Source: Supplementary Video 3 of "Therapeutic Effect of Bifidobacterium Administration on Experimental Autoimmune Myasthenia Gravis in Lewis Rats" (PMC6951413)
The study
The authors give probiotic bacteria to Lewis rats with experimental autoimmune myasthenia gravis, a disease in which the immune system attacks the acetylcholine receptor (AChR), and use cultured cells to examine how the bacteria act on immune cells.

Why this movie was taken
It is the probiotic condition of a co-culture test. Rat bone marrow-derived dendritic cells were exposed for 4 h to BBmix (two Bifidobacterium animalis subsp. lactis strains), washed, loaded with the AChR peptide R97-116 and plated on collagen-coated dishes. Rat CD4+ effector T cells specific for that peptide, labelled with the dye CFSE (green), were then added. Companion movies show dendritic cells without bacteria and dendritic cells exposed to TGFβ. Single panel: green fluorescence over differential interference contrast (grey), which also shows cells without dye. 20X objective, one frame every 30 s for 60 min; 1.31 µm per pixel as acquired, 512 × 512 pixels.

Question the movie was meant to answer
How do the green T cells behave over an hour beside dendritic cells exposed to BBmix, how many move or stay put, and how fast?

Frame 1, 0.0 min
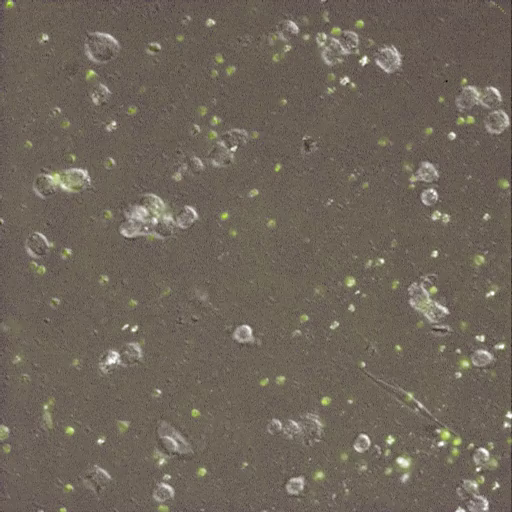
Two partners of an immune conversation share this dish. The large, granular, undyed cells are most likely the bone marrow-derived dendritic cells, which hold R97-116, a fragment of the acetylcholine receptor, on MHC class II; the small CFSE-labelled cells are CD4+ effector T cells whose receptors recognise it. In other systems, T cells crawl over collagen and scan dendritic cells by touch. A strong antigen signal, backed by co-stimulation and adhesion, makes them stop and build a synapse, whereas weak or tolerising signals tend to allow only brief contacts. BBmix could shift that balance by changing the dendritic cells' maturation, so T-cell speed and arrest serve as readouts of how they present antigen.

At the start, most T cells are compact, rounded and scattered singly between the dendritic cells, so many appear not yet engaged or polarised for crawling. Some already lie against dendritic cells, but one image cannot separate a synapse from chance settling. The dendritic cells sit singly or in clusters, mostly rounded with few long processes. CFSE signal overlying one pair and a larger cluster could be T cells on top, or dye taken up from damaged cells. Small, bright, weakly labelled bodies are probably dying cells or debris, which should not be counted as arrested T cells.

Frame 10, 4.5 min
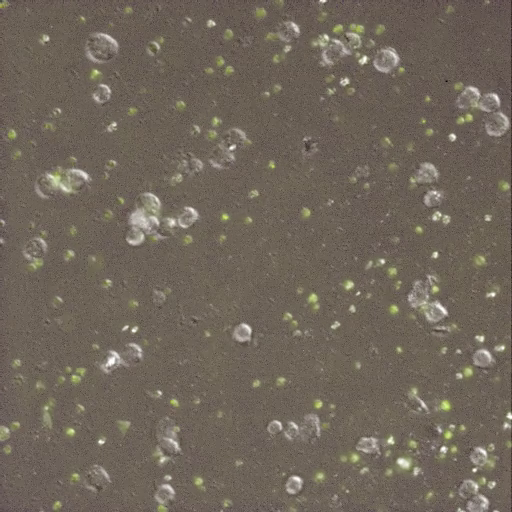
T cells are still raining out of suspension onto the collagen, so the early encounters are partly set by sedimentation. Labelled bodies in focus rise from about 120 to 145 by 5 min. Blurred CFSE-labelled cells appear in open areas at about 1.5 min and sharpen within half a minute as they reach the focal plane, which makes new neighbours of dendritic cells a poor measure of migration. Among settled T cells, many stay put while several shift by about 10 to 30 µm, roughly 2 to 6 µm/min. They remain round and mostly move the same way, so drift or weak rolling may contribute alongside crawling.

The undyed spindle cell, possibly a dendritic cell, shortens from about 150 to 40 µm. One process recoils quickly in the first minute and the opposite one goes mostly after 3 min, probably through loss of adhesion and actomyosin contraction. A T cell stays on its body throughout, but nothing shows that contact caused the retraction; handling stress or ordinary tail release could explain it. Low in the field, a second spread cell draws in one edge but keeps a thin sheet on the collagen, so it has not rounded up.

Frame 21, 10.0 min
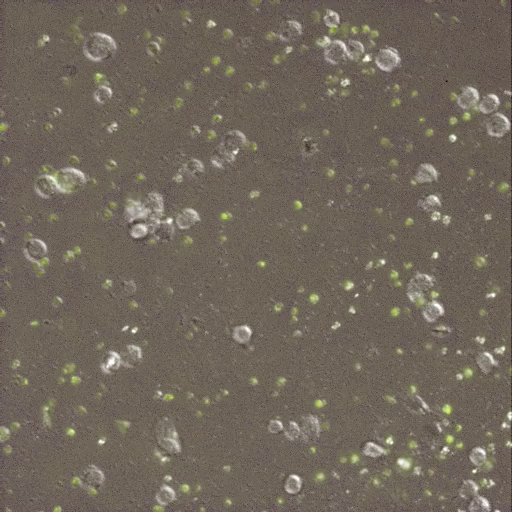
Settled T cells are separating into firmly held and loosely held ones, but weak attachment explains much of the movement as well as active search does. A T cell landing at about 7 min slides roughly 40 µm during its first minute, then about 15 and 10 µm in the next two, as expected when adhesion gradually takes hold. Another round T cell closes about 25 µm on a stationary T cell and touches it by 9 to 10 min. A pale undyed cell travels about 40 µm the same way, fastest at the end, which strengthens the case for drift or rolling.

Several T cells stay beside dendritic cells throughout, including those under the isolated one at the left. This fits stable contact, though cells away from dendritic cells also stay put, so arrest is not yet specific to antigen. Within the large cluster, undyed cells shift against one another, while a few isolated ones become angular, probably as they begin to grip the collagen.

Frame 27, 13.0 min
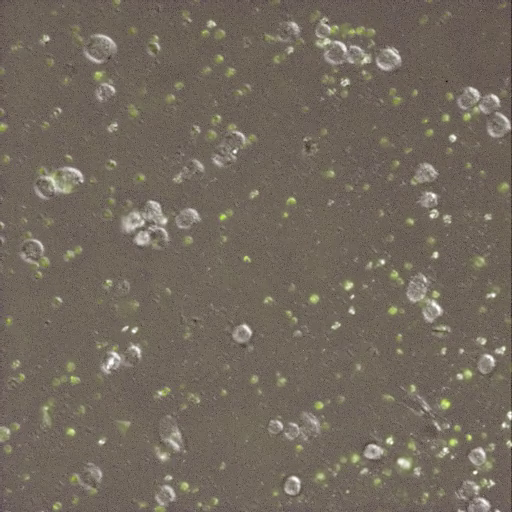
Cell-cell adhesion and contractility are probably reshaping the large cluster: its undyed cells shift against one another, and by 12 to 13 min several show clearer, rounder outlines. The spindle cell that had retracted is meanwhile spreading again. It puts out thin processes along its old axis and reaches about 80 µm by 13 min, with the same T cell still on its body. Its earlier recoil was therefore reversible, and that T-cell contact does not prevent it from regaining a grip on the collagen.

T-cell movement is becoming harder to explain by drift alone. One round T cell in open collagen covers about 17 µm in the first minute, pauses, then turns and moves about 10 µm, while other T cells nearby barely shift. This stop-and-turn could be early crawling, though without a visible leading edge, weak rolling remains possible.

Delivery by settling also continues: a blurred T cell appears near the upper dendritic pair at about 11 min, slides roughly 20 µm as it comes into focus, then stays beside it. Two touching T cells away from any dendritic cell also remain together, so a lasting contact alone does not demonstrate antigen recognition.

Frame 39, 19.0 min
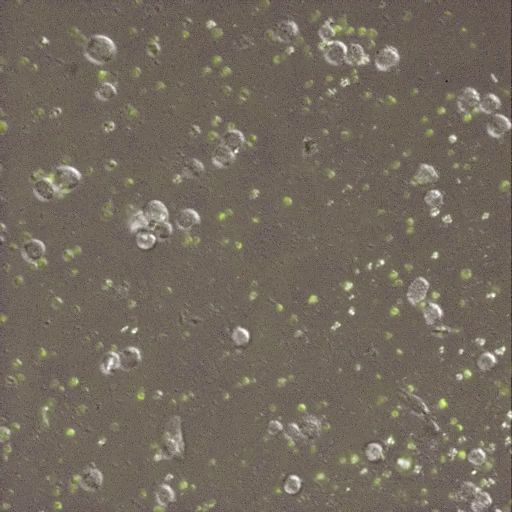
Adhesion is increasingly deciding which T cells stay put. Several round T cells in open areas still shift 15-30 µm over six minutes, largely toward the same side, while neighbours and most dendritic cells barely move. That shared direction favours drift or loose rolling, so it tempers my earlier leaning toward crawling. One T cell that had been sliding through open collagen comes to rest by about 17 min without touching a dendritic cell, probably because its grip on the collagen strengthens.

At about 14 min another T cell appears out of focus near the dendritic cell beside the large cluster. By 15 min a second T cell sits against the one already resting there, most likely the same arrival, and the pair stays. Lasting proximity here may reflect T cell-T cell adhesion as much as antigen recognition.

The undyed cells diverge: those in the large cluster become rounder and more distinct, probably through cortical tension, while the spindle cell keeps its regained processes. Low in the field, the spread cell's thin sheet narrows and turns straight-edged by 18 to 19 min, with its granular body still on it, so its attachment is being remodelled rather than newly won.

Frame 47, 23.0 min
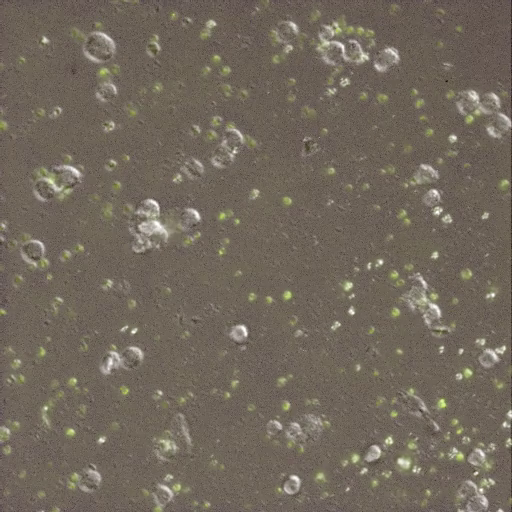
Dendritic cells are turning from rounding to active surface remodelling, probably driven by actin. In the large cluster, cells press together from about 20.5 min, and by 23 min the lowest has become lumpy; an out-of-focus haze toward the neighbouring dendritic cell may be a veil held above the collagen. The smooth oval cell at right lengthens by 21.5 min, then becomes ragged, while two nearby T cells stay put. Several other round cells become angular or pear-shaped. Veils enlarge the surface available for T-cell scanning, though blebbing from stress could look similar. Low in the field, the spread cell's granular body separates from its thin sheet, with CFSE signal now over the body, perhaps from a T cell on top.

T cells still travel mostly toward one side and stay round: one covers about 35 µm, fastest after 21.5 min, while a neighbour is fixed. Another slides about 20 µm and slows beside a T cell, again suggesting drift checked by adhesion.

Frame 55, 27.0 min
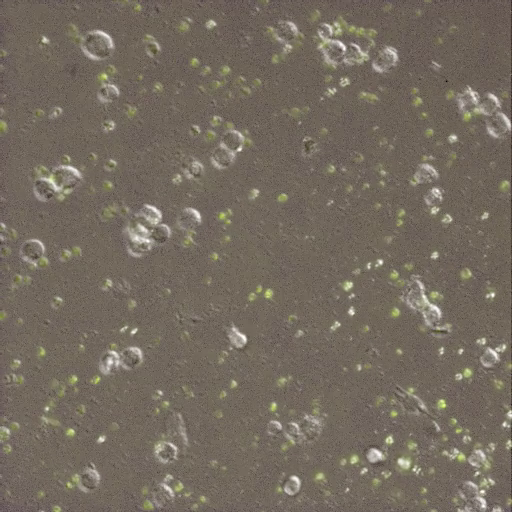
Dendritic cells are remodelling reversibly and out of step with one another, as expected if cortical actin and contractility alternate between protrusion and rounding. In the large cluster, a distinct round cell appears by 23.5 min where the ragged edge was, and the haze is gone by 24.5 min. The veil I proposed is therefore less certain: it was either a brief protrusion or a cell out of focus. Meanwhile, the isolated smooth cell below becomes oval by 25 min, then pear-shaped with a ragged narrow end, probably a polarising cell that remains tethered there. Low in the field, the granular body rounds up beside the thin sheet and its CFSE signal fades, so any T cell on top did not hold on.

One T cell travels about 40 µm at a fairly steady 10 µm/min past a fixed neighbour. In open collagen, two T cells approach a third that stays put; the brighter one speeds up after 25.5 min, while the other moves around the stationary cell. These unequal paths suggest some crawling, though drift still favours the same side.

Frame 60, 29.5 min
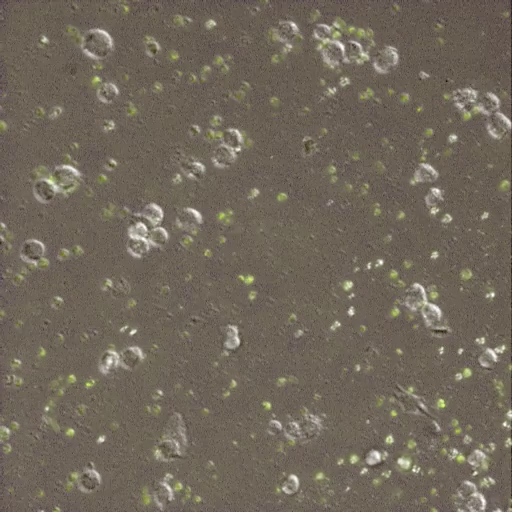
The dendritic cells keep switching between rounded and spread states, probably as contractility and adhesion change locally. Low in the field, the rounded granular body flattens from about 28 min and rejoins its thin sheet, so that sheet was a usable foothold rather than an abandoned remnant. In the large cluster the opposite occurs: ragged outlines draw in, leaving four distinct rounded cells. The isolated pear-shaped cell gains a second lobe across a waist, which could be protrusion or blebbing.

Contact alone does not hold passing T cells. The bright cell reaches the fixed T cell at about 28 min, then continues past, covering about 30 µm in all at roughly 12 µm/min and ending against its other moving companion. Both travel in the prevailing direction, so drift remains possible. Toward the lower left, a T cell that had slid in beside a dendritic pair elongates at about 29 min and shifts roughly 10 µm while its neighbour stays put. Its change of shape hints at polarisation, but it too moves with the prevailing direction, so it does not separate crawling from drift. Several T cells still stay beside the upper cluster and the left dendritic pair.

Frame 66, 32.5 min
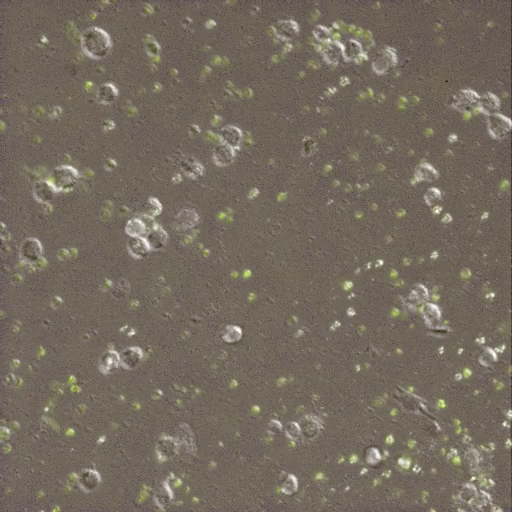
Dendritic cells are changing height and surface form within minutes, probably as adhesion and cortical contraction shift. Beside the large cluster, one loses its high, rounded relief from about 30.5 min and is a low, granular disc by 31 min. Spreading would explain this, but its outline hardly widens, so membrane damage and loss of contents remain possible. A cell near the lower-right corner also turns faint and ragged. In the cluster, the upper cell narrows and roughens. The isolated two-lobed cell instead draws back into one compact body, showing that its second lobe was reversible. Low in the field, the granular body again rounds up apart from its sheet.

T-cell contacts are also loosening. A T cell beside the small upper-left dendritic cell stays close until 32 min, then shifts roughly 10 µm away, while the travelling T-cell pair separates. Elsewhere, a T cell moves about 20 µm to join a stationary T cell, so encounters continue without dendritic-cell contact. Several T cells by the upper cluster and left pair remain, so retention is selective, though its cause is unresolved.

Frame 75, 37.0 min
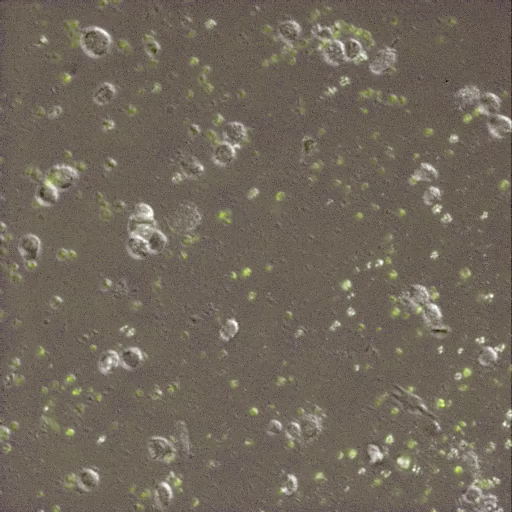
The low, granular dendritic cell beside the large cluster is most likely spreading, because it widens from about 33 to 42 µm, mostly by 35 min. That weakens my earlier reading of membrane damage, although swelling could also widen a failing cell. At the upper right, one of three grouped cells, already rough-edged, also loses its raised outline by 36.5 min and becomes a ragged granular patch, while the two beside it stay raised. In the cluster itself, the upper cell turns ragged from about 34 min, settles onto its neighbours and is a smooth cap by 37 min, probably through local protrusion followed by cortical tension and cell-cell adhesion. Low in the field, the granular body stays rounded while its sheet narrows to a strip, so this foothold is now shrinking.

The T cell leaving the small upper-left dendritic cell completes its separation: it moves about 27 µm in all, fastest at 33-34 min, then slows in open collagen. That contact was transient, and release followed by drift explains it as well as crawling. T cells around the upper cluster and left pair largely remain, so retention still varies between sites, but this does not show that it depends on antigen.

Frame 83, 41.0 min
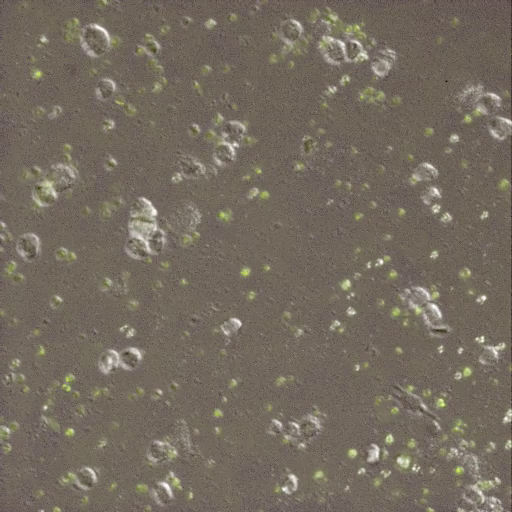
T-cell contacts can be passed through without arrest. Beside the small upper-left dendritic cell, two CFSE-labelled T cells close up and touch at 40.5 min, so their joint outline looks stretched; by 41 min one lies about 15 µm further on and looks thin and narrow. That brief thinness could be actin-driven polarisation, but about 30 µm/min is fast for crawling, so a weakly attached cell slipping past its neighbour fits at least as well. Other T cells stay round; one moves about 20 µm in the prevailing direction to a stationary pale cell.

On the left dendritic pair, which has carried diffuse CFSE signal since the start, the signal lies over the upper cell at 37-39 min, then mainly over the lower one by 41 min, just as the upper cell's outline begins to fade. A T cell may have crept across their surfaces, scanning both; its blur suggests it lies above focus, but labelled debris is possible. So retention there need not mean a fixed synapse.

The cluster's upper dendritic cell lengthens and roughens again. Low in the field, the thin strip broadens again, so its shrinkage was reversible.

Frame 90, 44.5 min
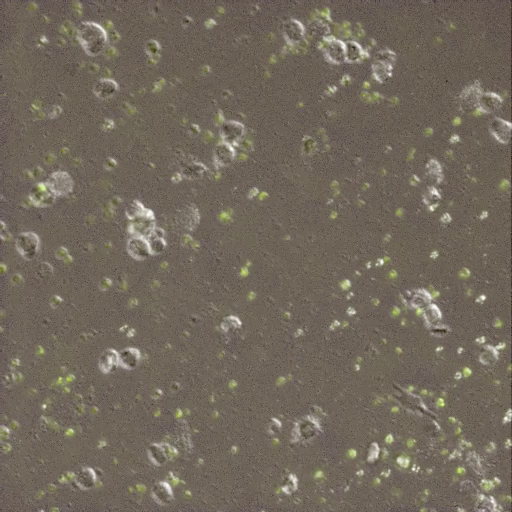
The upper dendritic cell of the left pair is probably failing or abruptly flattening: by 41.5 min its relief gives way to a granular disc that barely widens, so lost membrane integrity is at least as likely as spreading. Over its partner, diffuse CFSE signal gathers into a bright spot by 42-43 min and stays there, as if a T cell has settled on it, though engulfed labelled debris would look similar. Low in the middle, a small round cell does the same thing at 41.5 to 42 min: it loses its raised outline within a minute and becomes a flat granular patch against its larger neighbour, which stays raised with a ruffled rim.

Beside the small upper-left dendritic cell, what appears to be the thin T cell rounds up and travels about 100 µm at roughly 30 µm/min, reaching and then passing a pale cell. A bright neighbour moves the same way and leaves the field. Such fast, one-way travel favours drift of weakly attached cells over crawling.

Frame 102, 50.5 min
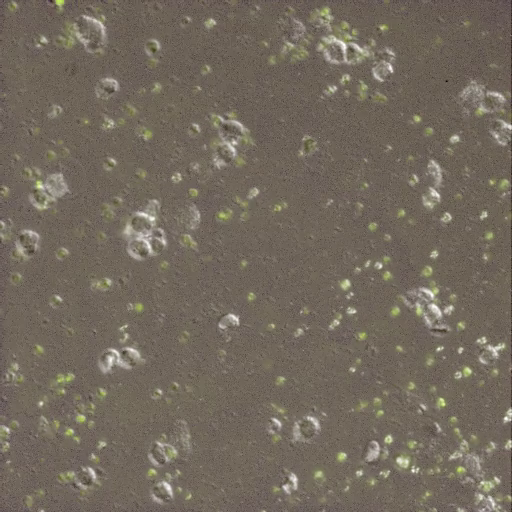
The contrast between firmly held and mobile T cells sharpens because fast travel is becoming common. Labelled cells that shift more than about 10 µm in half a minute rise from roughly 1 in 30 during most of the first half hour to about 1 in 9, nearly all toward the prevailing side. In open collagen, one bright T cell hardly moves until 46.5 min, then leaves its neighbour and travels about 135 µm, accelerating to roughly 50 µm/min. T cells in lymph nodes average a little over 10 µm/min [PMC4865483], so adhesion probably gave way and a fluid current carried it. Another T cell touches a stationary pale body at about 46 min and comes off its far side.

Dendritic cells remain contractile. In the large cluster, the top cell becomes ragged and narrow after 47.5 min while the one beneath rounds up. Low in the middle, the raised cell's ruffled rim smooths and the granular patch beside it narrows. In the last half minute the spindle cell, extended since it respread early on, abruptly collapses to small remnants, probably by retraction or rupture, and a cell in the upper cluster turns low and granular. The left pair's similar disc has since become angular, making spreading likelier there than I suggested, though a failing cell could also deform.

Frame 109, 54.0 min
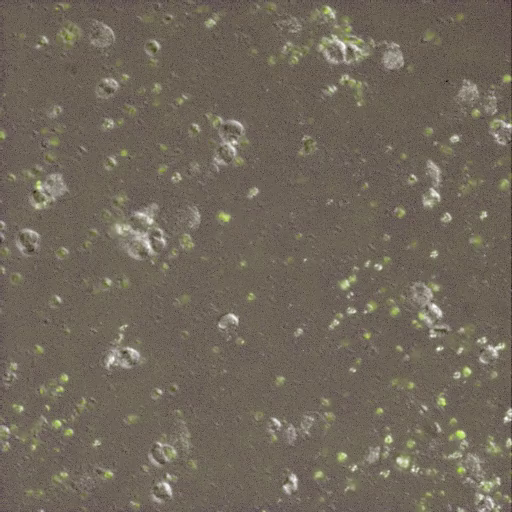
Dendritic cells are failing or flattening in quick succession, and failure now looks likelier for many. A pear-shaped cell at the lower right becomes a ragged patch by 51.5 min. Beside the upper cluster, a raised cell becomes a low granular disc by about 52 min. The large upper-left cell, a second cell of the upper-right group and the upper cell of the right-hand cluster follow between 52.5 and 54 min, without clear widening to suggest active spreading. Low in the middle, the remaining raised cell breaks into ragged granular patches at 52.5-53 min; near the lower-left corner a rounded cell fades to a faint stain by 54 min. Lost membrane integrity would explain this; shared stress such as illumination is possible, and nothing ties it to T-cell attack. My recent lean toward spreading for the left pair's disc is therefore weaker.

The loss coincides with faster T-cell traffic: nearly 1 in 5 labelled cells now shifts more than about 10 µm in half a minute, mostly the same way. A stronger current could both carry loose T cells and strain dendritic cells, but this coincidence cannot show which came first. Firmly held T cells in open collagen stay where they are through it.

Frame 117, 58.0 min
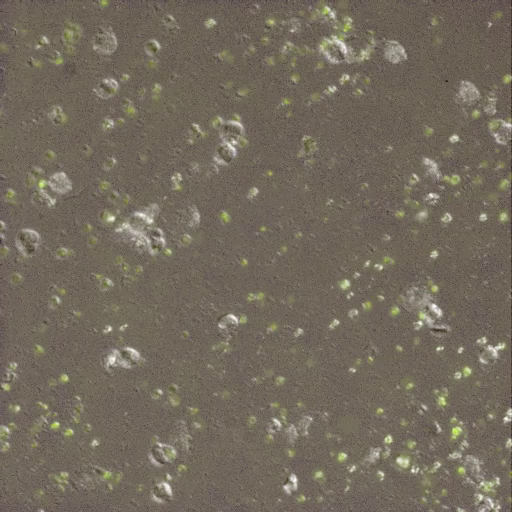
Loss of raised form continues among the dendritic cells, probably from failing membranes or collapse of cortical tension. In the upper cluster, one of two raised cells loses its relief at about 56-56.5 min, leaving faint granular material ringed by T cells. The lower cell of the left pair and the lower-left cell of the large cluster also turn ragged and granular. At right, another cell shrinks abruptly to a small body by 57.5 min, while a bright, blurred body that had overlain it comes away. Other raised cells persist, some beside T cells, so T-cell contact does not predict failure. The right-hand cluster's disc becomes broader and fainter, which fits either late spreading or swelling.

Fast traffic rises further, to almost 1 in 4 labelled cells, so a current moving loose cells is now the simplest explanation for most travel. Others stay anchored through it. The bright spot on the left pair stays as the cell beneath it fails, so retention there does not require an intact presenting partner. One T cell leaves its companion beside the granular disc, crosses about 28 µm in half a minute and lodges against the large cluster by 57.5 min, where it stays: here a dendritic cell, or the obstacle it forms, does stop a moving T cell.

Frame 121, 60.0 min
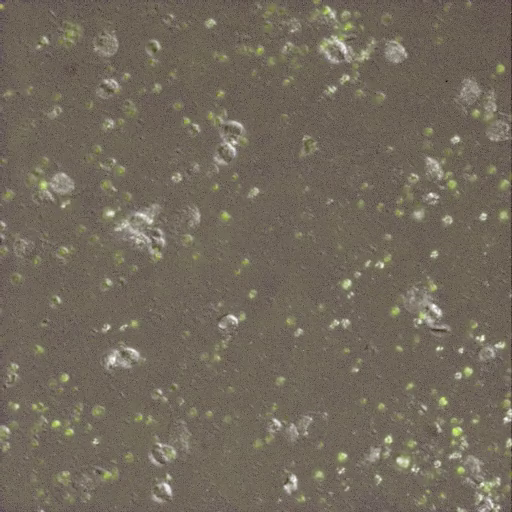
Dendritic cells keep failing to the end, and the isolated cell near the left edge gives the strongest evidence for membrane rupture. It is still raised at 58.5 min, becomes a slightly wider granular disc by 59-59.5 min and leaves only a faint, ragged remnant at 60 min. Swelling followed by loss of contents fits this better than spreading; in pyroptotic macrophages, swelling likewise precedes rupture and the volume falls afterwards [PMC6294780], though nothing here identifies the type of death. A cell at the right edge and another toward the lower right also flatten and turn granular, so a shared stress remains plausible.

A T cell, if it is the same one throughout, leaves a pale body above the large cluster and travels about 75 µm at roughly 40 µm/min, slowing in the last half minute. About 1 in 5 labelled cells is still travelling fast, mostly the same way, which suggests a current. The bright spot on the left pair, the T cell lodged against the large cluster and several by the other clusters stay put. The hour therefore shows mobile and retained T cells, but with drift and dendritic-cell failure, this movie alone cannot assign either behaviour to BBmix or antigen recognition.

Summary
Dendritic cells probably offer the AChR peptide to CD4+ T cells by touch; T cells crawl, test surfaces and stop where signal and adhesion suffice. Here, CFSE-labelled bodies rose from about 120 to 170 in the first 15 min as T cells settled, so early contacts partly reflect landing. Most then stayed put, beside dendritic cells or alone on collagen; the rest moved mostly in one direction, round and often past the cells they touched. Cells moving more than about 10 µm in half a minute stayed near 3-5% until about 40 min, then rose to roughly 20-25% by 54-58 min, in the same general direction. That fits a strengthening current carrying loose cells better than crawling.

The dendritic cells first rounded or respread (one spindle cell shrank to 40 µm, then regrew by 13 min), then alternated between protrusion and compact form, probably through actin and contractility. Loss of raised form began around 30.5 min, recurred at 36.5 and 41.5 min and spread after 50 min. By 60 min many were granular discs or ragged remnants, most likely from membrane failure, although some may have spread.

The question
Partly. Over any six minutes up to about 46 min, roughly 60-70% of labelled bodies had one still within 10 µm of where they began (about 10% by chance), falling to about half after 49 min; bright debris is included. Of 263 bodies followed for at least 10 min, 102 (39%) ended less than 13 µm from their start, but fast cells are under-represented. Tracked bodies had a median of about 0.6-0.9 µm/min, near the measurement limit, and about one in seven exceeded 4 µm/min; individual late runs reached 30-50 µm/min. Contacts could be lasting or brief. Retention away from dendritic cells and shared direction mean that neither arrest nor speed measures antigen recognition here. The companion movie without bacteria shows a similar median speed and the same prevailing direction, but no late surge. The TGFβ movie has much less shared direction. With one movie each and different cell densities, I cannot assign a BBmix effect.

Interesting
Dendritic cells lose relief in quick succession, clearest at 50-60 min, while those I followed in the movie without bacteria stay raised. This could be lytic death from bacterial exposure, or a chamber problem such as drying, osmotic change or flow, since the fast T-cell traffic rises over the same period. I am confident of both changes, less of death, and cannot say which drives which. A viability dye, tracer beads, and unimaged and T-cell-free controls would test it.

T cells gather around the upper dendritic cluster: the labelled area there doubles by 10-20 min, then stays nearly level to about 45 min. Adhesion, chemokines or trapping of drifting cells could explain this; I am fairly sure of the accumulation, not its cause. Peptide-free dendritic cells, MHC class II or LFA-1 blockade, and beads as passive tracers would separate these.

Two T cells in open collagen resist the drift: a bright one right of the large cluster stays all hour and collects neighbours, and another slides in, stops at about 17 min and stays to the end while others pass it. Integrin adhesion or poor health could hold them. I am confident that they stay, unsure why. Integrin blockade, calcium imaging and a viability dye would help.

